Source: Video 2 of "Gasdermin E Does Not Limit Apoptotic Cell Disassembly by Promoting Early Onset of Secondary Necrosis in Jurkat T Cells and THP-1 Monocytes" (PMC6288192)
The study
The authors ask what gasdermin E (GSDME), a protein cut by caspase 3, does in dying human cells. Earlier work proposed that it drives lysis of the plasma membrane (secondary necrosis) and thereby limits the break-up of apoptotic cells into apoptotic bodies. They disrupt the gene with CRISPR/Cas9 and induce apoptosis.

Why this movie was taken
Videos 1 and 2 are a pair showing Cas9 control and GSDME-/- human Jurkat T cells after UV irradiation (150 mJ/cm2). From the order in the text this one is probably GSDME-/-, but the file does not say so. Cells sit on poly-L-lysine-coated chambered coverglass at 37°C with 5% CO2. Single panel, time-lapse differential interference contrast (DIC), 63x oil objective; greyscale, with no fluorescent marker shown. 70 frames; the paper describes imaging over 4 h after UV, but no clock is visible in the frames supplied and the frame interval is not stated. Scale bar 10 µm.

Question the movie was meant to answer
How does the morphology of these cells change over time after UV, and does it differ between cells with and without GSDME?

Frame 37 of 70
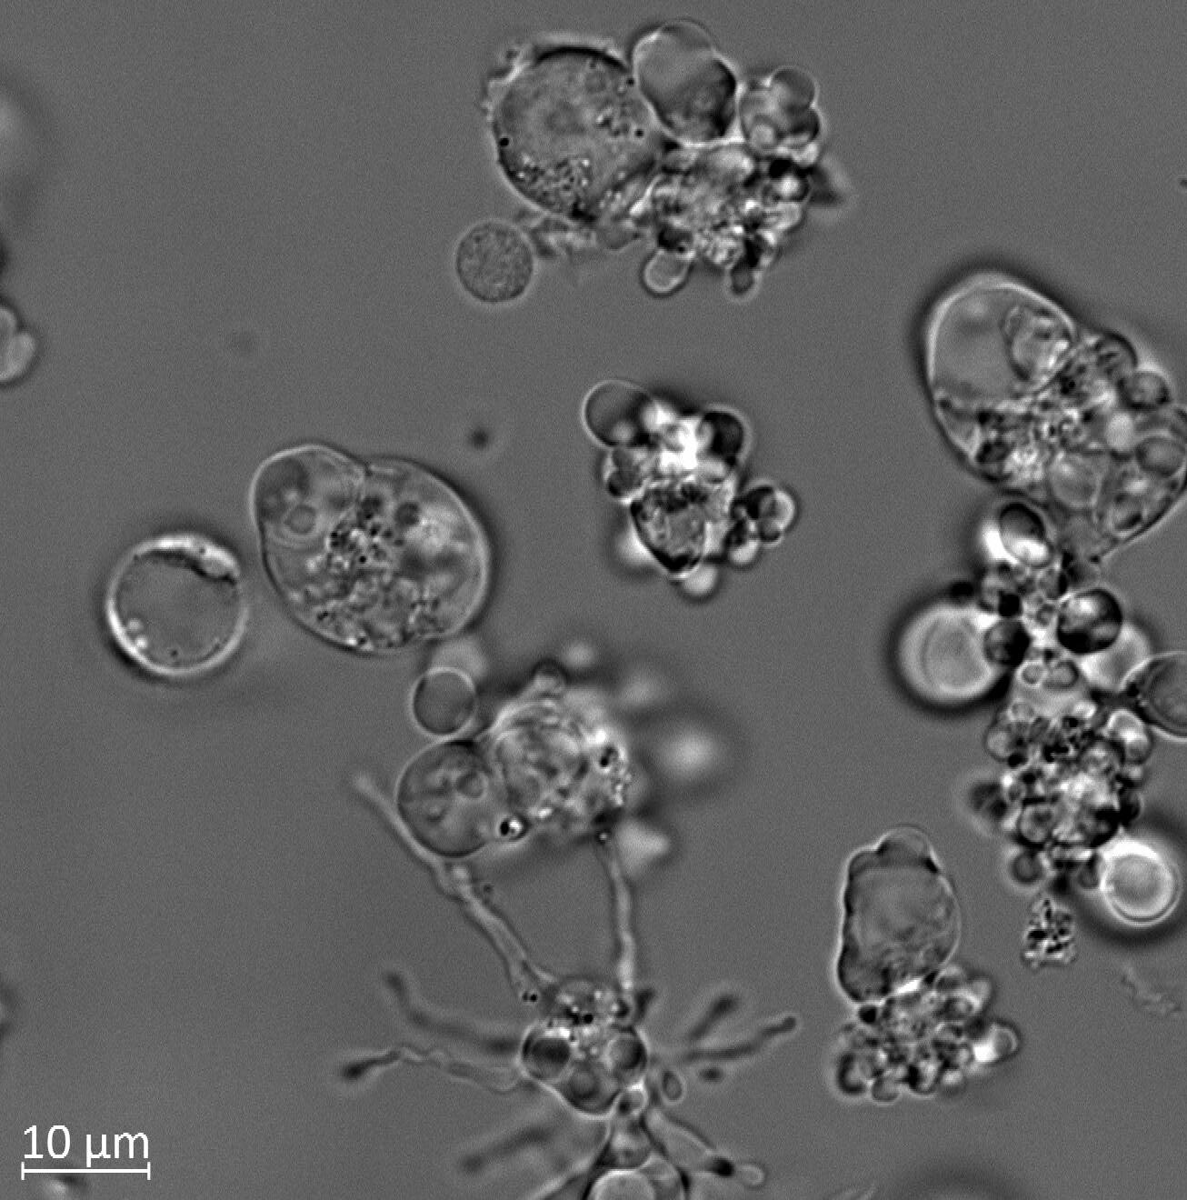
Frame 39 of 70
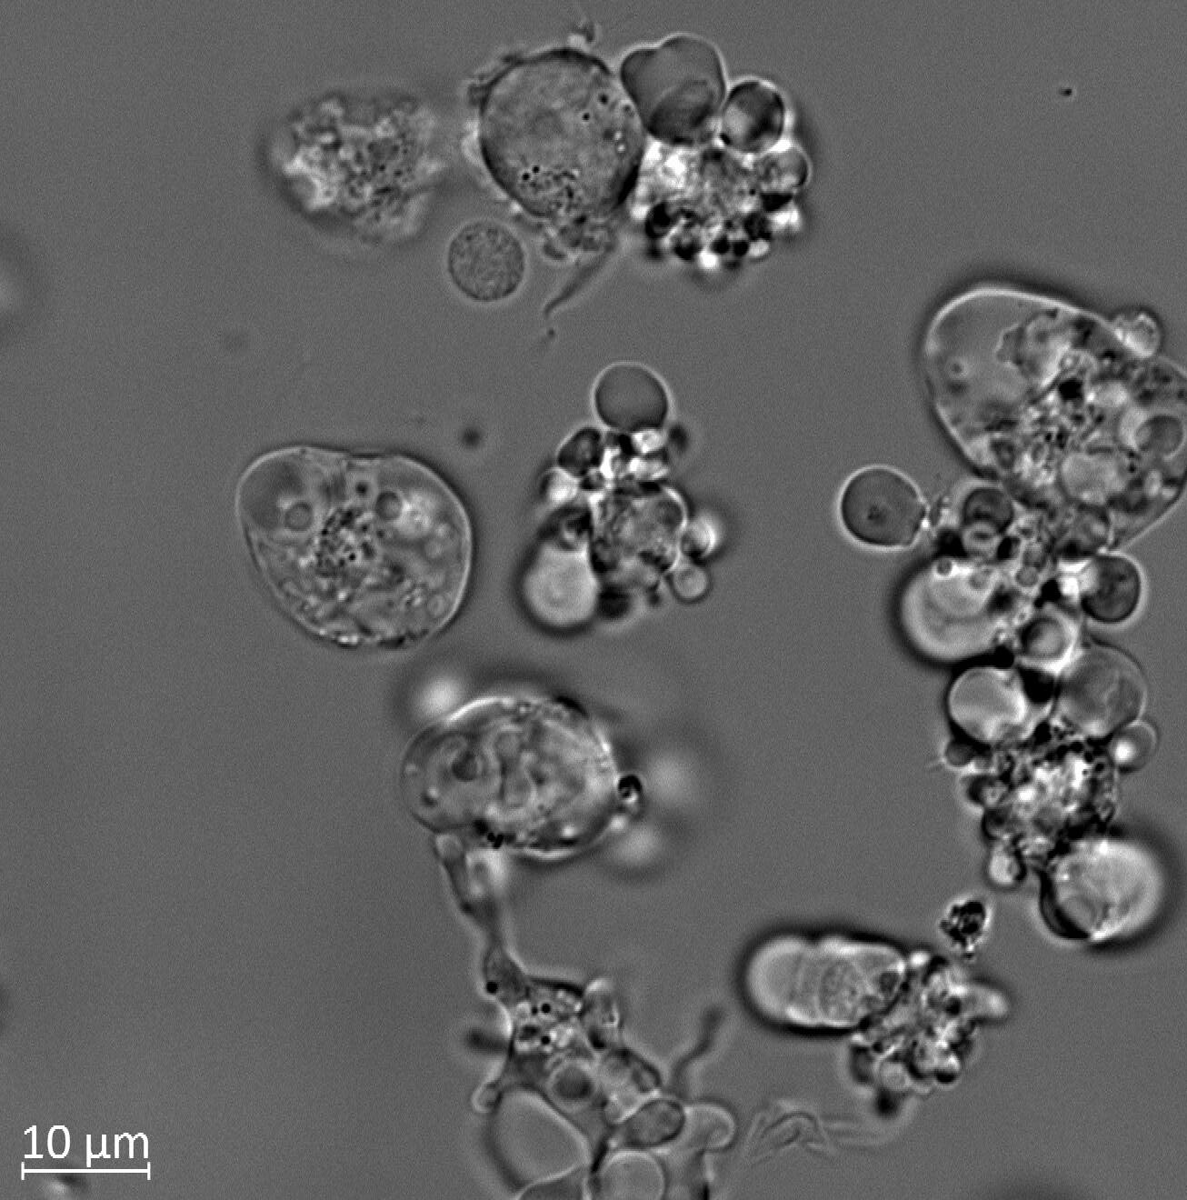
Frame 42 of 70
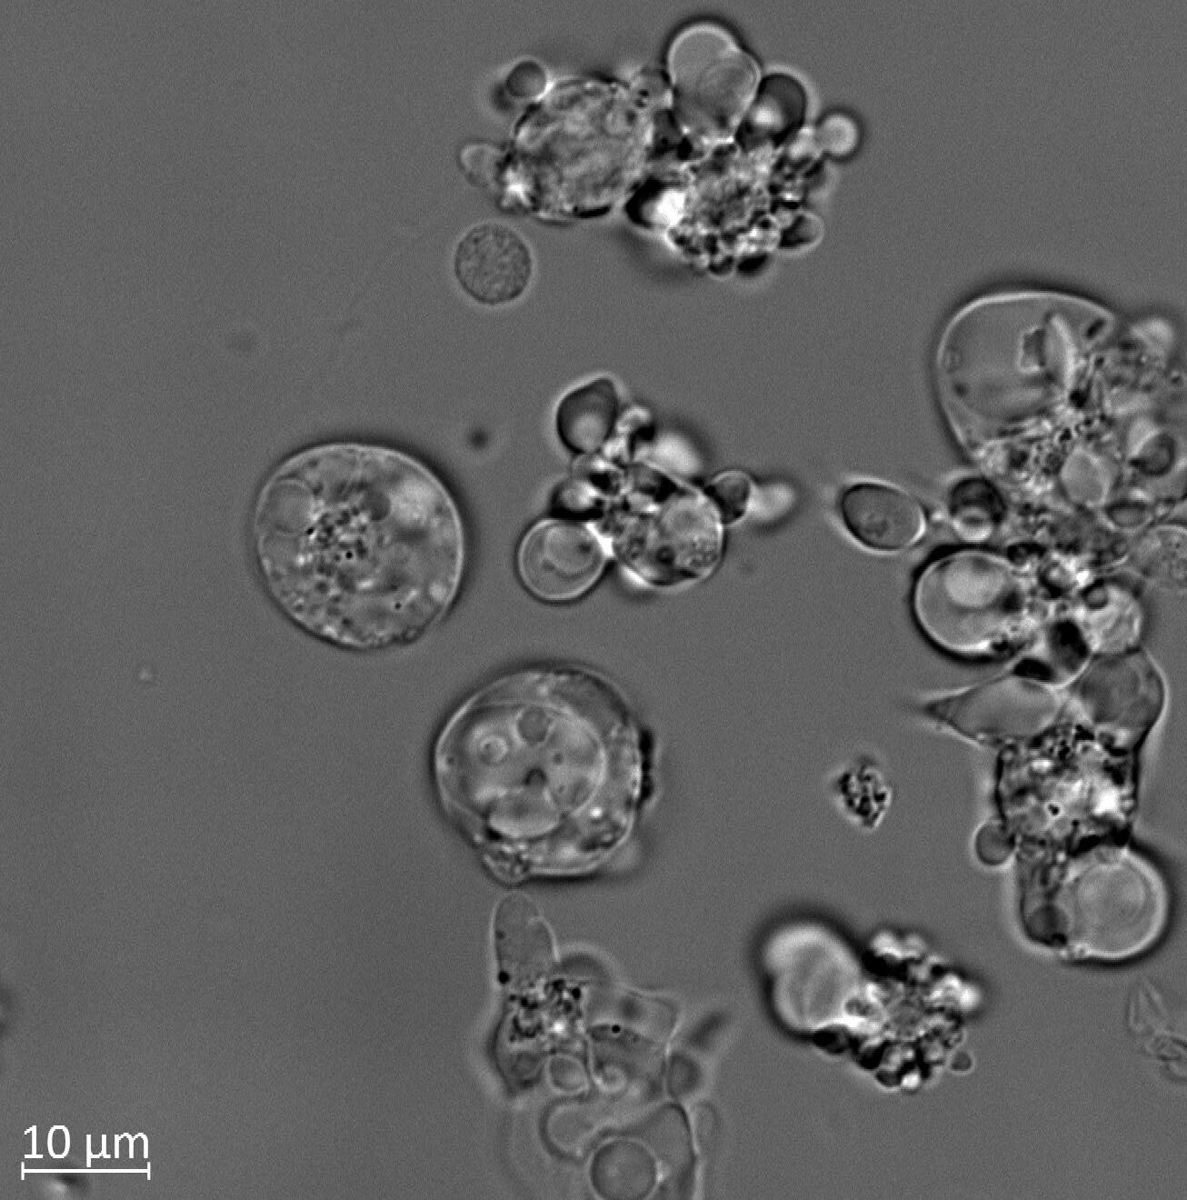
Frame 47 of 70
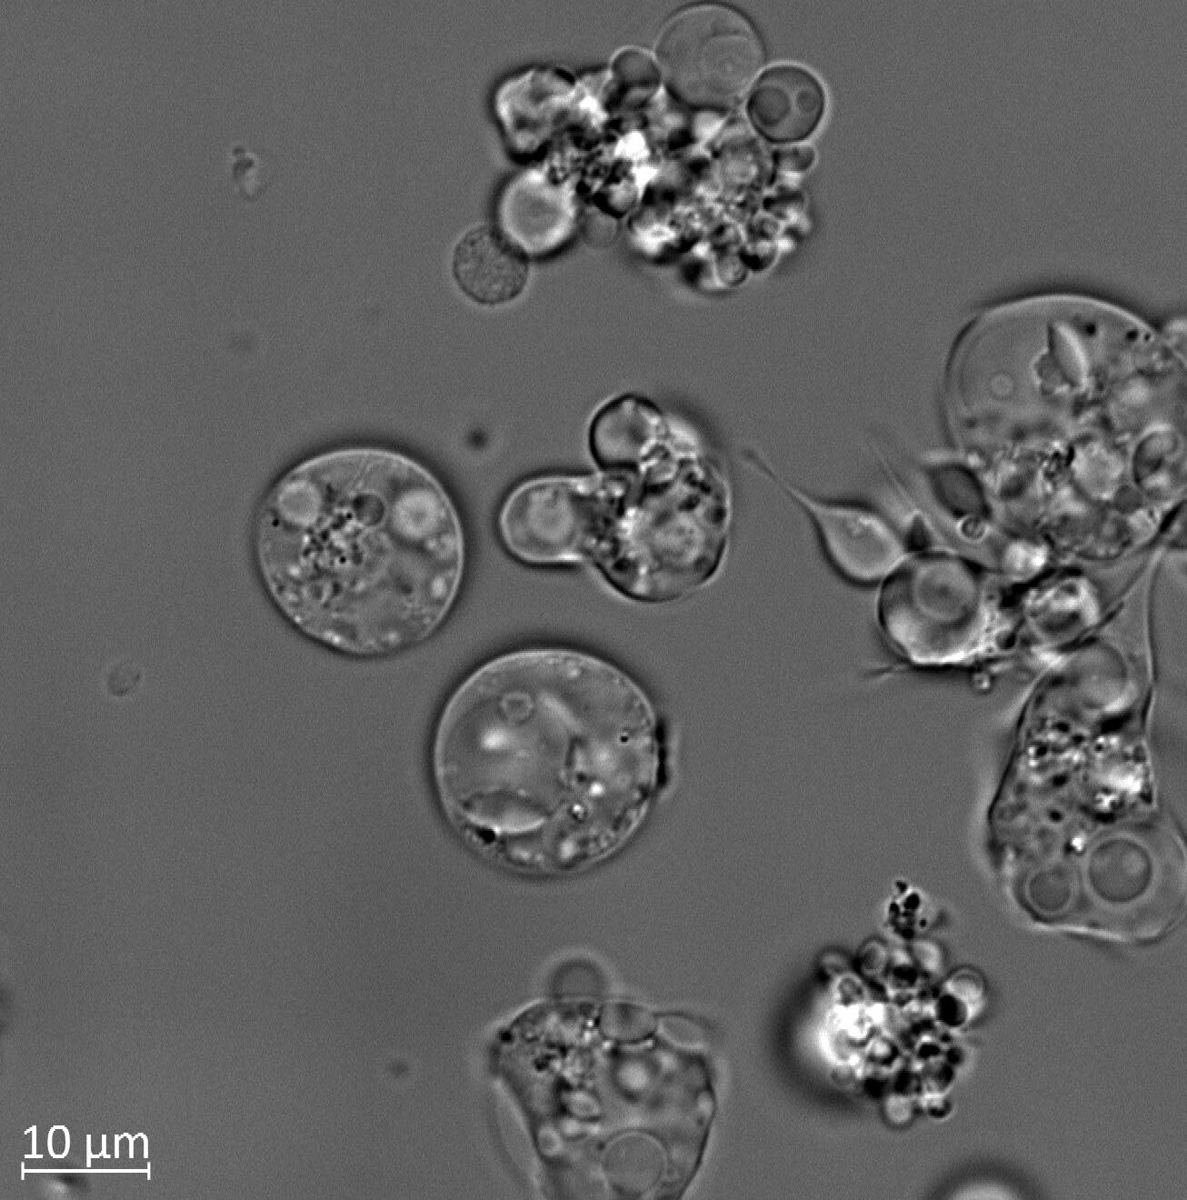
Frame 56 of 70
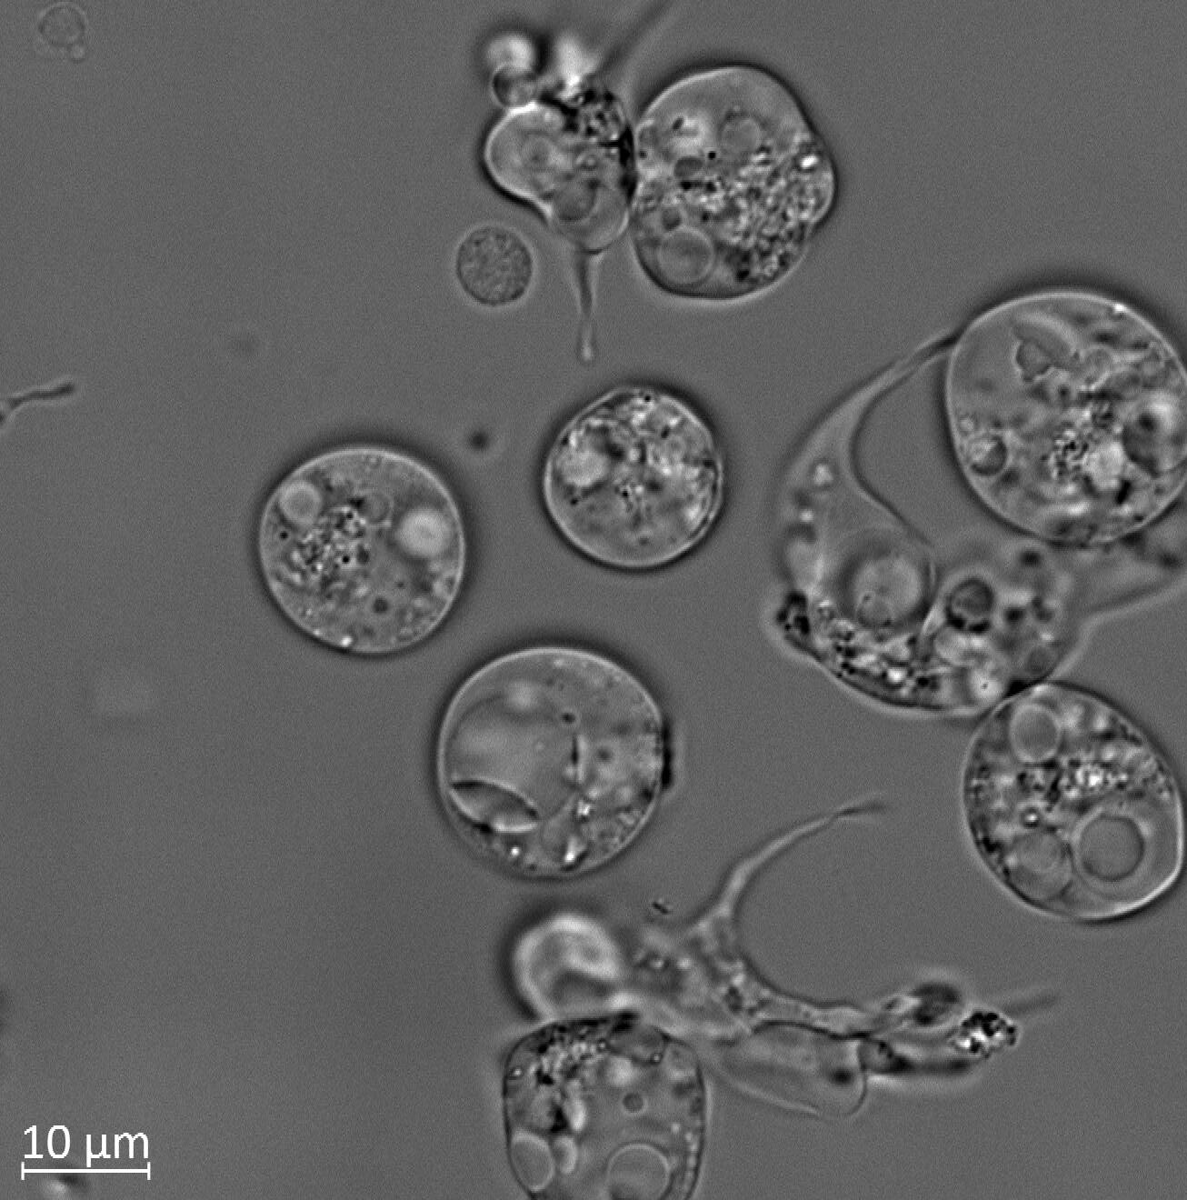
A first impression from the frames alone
A side lobe with a concentric inner body appears to become a clear compartment with a marginal crescent. From about frame 36 the large side lobe shows a round inner outline. This ring-in-lobe persists while spindles are drawn out (frames 42-54), then comes under the same outline as the granules (56-58). By frames 62-70 it is a large clear round compartment with a smooth crescent against one side and a few small spots inside. A crescent at the rim resembles the marginated chromatin known from apoptotic nuclei. Inference: the nucleus, or a large part of it, may have been displaced into one bleb, survived as a bounded compartment and swelled as the cell rounded. A vacuole holding a folded vesicle is the main alternative.

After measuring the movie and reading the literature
Dying T cell's nucleus may become capped bubble
In one dying human T cell, a smooth 5-micrometre disc inside a large surface bulge turns, frame by frame, into a bright crescent on the wall of a clear round bubble about 9 micrometres wide, which is probably the swollen nucleus with its condensed DNA in a cap, although no DNA stain was used to test this.

No DNA or envelope marker is present in either movie, so whether this structure is a nucleus cannot be tested here. What follows is one measured cell with two unmeasured parallels.

A UV-treated Jurkat cell, the middle one of the right-hand stack, blebs violently and throws out one large lobe. From frames 42-43 a smooth disc sits in that lobe. In 17 of 17 fitted frames (45-61) its edge is 91-100% complete and its diameter is 4.99 ± 0.20 µm, above random positions in the same frames; a simpler edge-height score did not separate it. Thin processes are drawn out and withdrawn meanwhile, and the lobe then merges with the granular body.

Over frames 61-67 the disc narrows from 5.0 to 1.7 µm and ends as a crescent 6.9 by 1.9 µm. A dark dot and a small attached vesicle persist through much of this. The disc is therefore the crescent. A cap turning edge-on fits the narrowing, but the longer axis means that some spreading is also needed. The clear compartment is a different, fainter circle about 9.2 µm across. It beats chance in 9 of 13 frames, not before frame 60; earlier it is seen by eye only. So the first reader's observation stands with two corrections: the ring becomes the crescent and not the wall, and frames 36-41 are poor evidence because of focus.

The best reading is a nucleus displaced into a bleb, with chromatin collapsed into one cap while the rest of the space cleared. Support is comparative: in one neighbour a lobulated central body clears over frames 41-43 and leaves a compartment with a lens on its wall, and in one Video 1 cell a textured body in a lobe becomes a smooth disc to one side of a clear compartment. Against it, only 2 of about 10 rounded cells in the main movie show such a cap clearly, and nested vesicles are common. I put the nuclear reading at about 60%, a vacuole with a folded vesicle at about 28%. Swelling itself was not measured; the lobe fit failed.

The paper describes only blebbing and no effect on secondary necrosis; Figure 1H pictures similar lobes without comment. The nearest paper opened, PMC5663759, shows DNA sorted unequally into apoptotic bodies of UV-treated Jurkat cells. Chromatin caps are textbook. What remains is the time course: in one lobe, back into the rounding cell, ending as a capped clear sphere. A DNA dye with a lamin or envelope reporter would decide it.

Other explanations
1. Swollen vacuole or invaginated bleb holding a folded vesicle or cytoplasmic cap (about 28%). For: blebs are reabsorbed and nested round vesicles occur elsewhere, for example in the lower right cell; the wall appears as the lobe merges with the body. Against: the neighbour's compartment arises from the central body, not from a single bleb, though a side lobe also merges into that cell at frames 36-42, which weakens this point; no other candidate nucleus is seen in focus. 2. Only a fragment of the nucleus was in the lobe, the rest among the granules (perhaps a third of the nuclear reading; not excluded without DNA dye). Several other cells show multiple small round bodies. 3. Focus or shading artefact: rejected; the narrowing is progressive over frames 61-67, the crescent lasts through frame 70 and internal marks persist. 4. Disc and crescent are different objects: rejected by frame-by-frame continuity. 5. Rotation of a fixed cap versus real flattening and spreading: not separated; the long axis grew from about 5.6-6.0 to 6.9 µm, so rotation alone is not enough.

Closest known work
Nearest opened: PMC5663759 (passages). UV or anti-Fas Jurkat cells with Hoechst: apoptotic bodies fall into DNA-containing and DNA-poor classes; a few larger particles carry about as much DNA as a whole apoptotic cell (excluded by the authors as possible cells). Same: nuclear material goes unequally into membrane lobes, same cell type and UV dose. Left as new: the time course in which a body in one lobe returns to the rounding cell and ends as a crescent on the wall of a clear compartment. PMC3206950 (opened, passages): large blebs entrap extruded nuclear material, also with camptothecin; COLO 320DM micronuclei, serum-induced case not apoptotic. PMC12401683 (opened, one passage): membrane rupture and release, not nuclear shape. Not opened, abstract openings only: PMC4490561 (nuclear contents excluded from beads), PMC11174527 (label-free tomography of cell death). Chromatin crescents and ROCK-driven movement of nuclear material into blebs are established knowledge; the classical papers were not found by the search and not opened.

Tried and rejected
Edge-step height as a disc score did not beat the random-position null and gave outlying diameters in 3 of 18 frames; edge completeness did separate. The compartment fit failed to beat its null in 4 of 13 frames, and the null grid was coarser than the target grid. Automatic fit of the lobe's outer circle was unstable (8.9 to 57 µm), so equality or growth of lobe and compartment is untested. No duplicated frames; few saturated pixels. No clock, so no times in minutes. Cell counts are by eye, not blind.

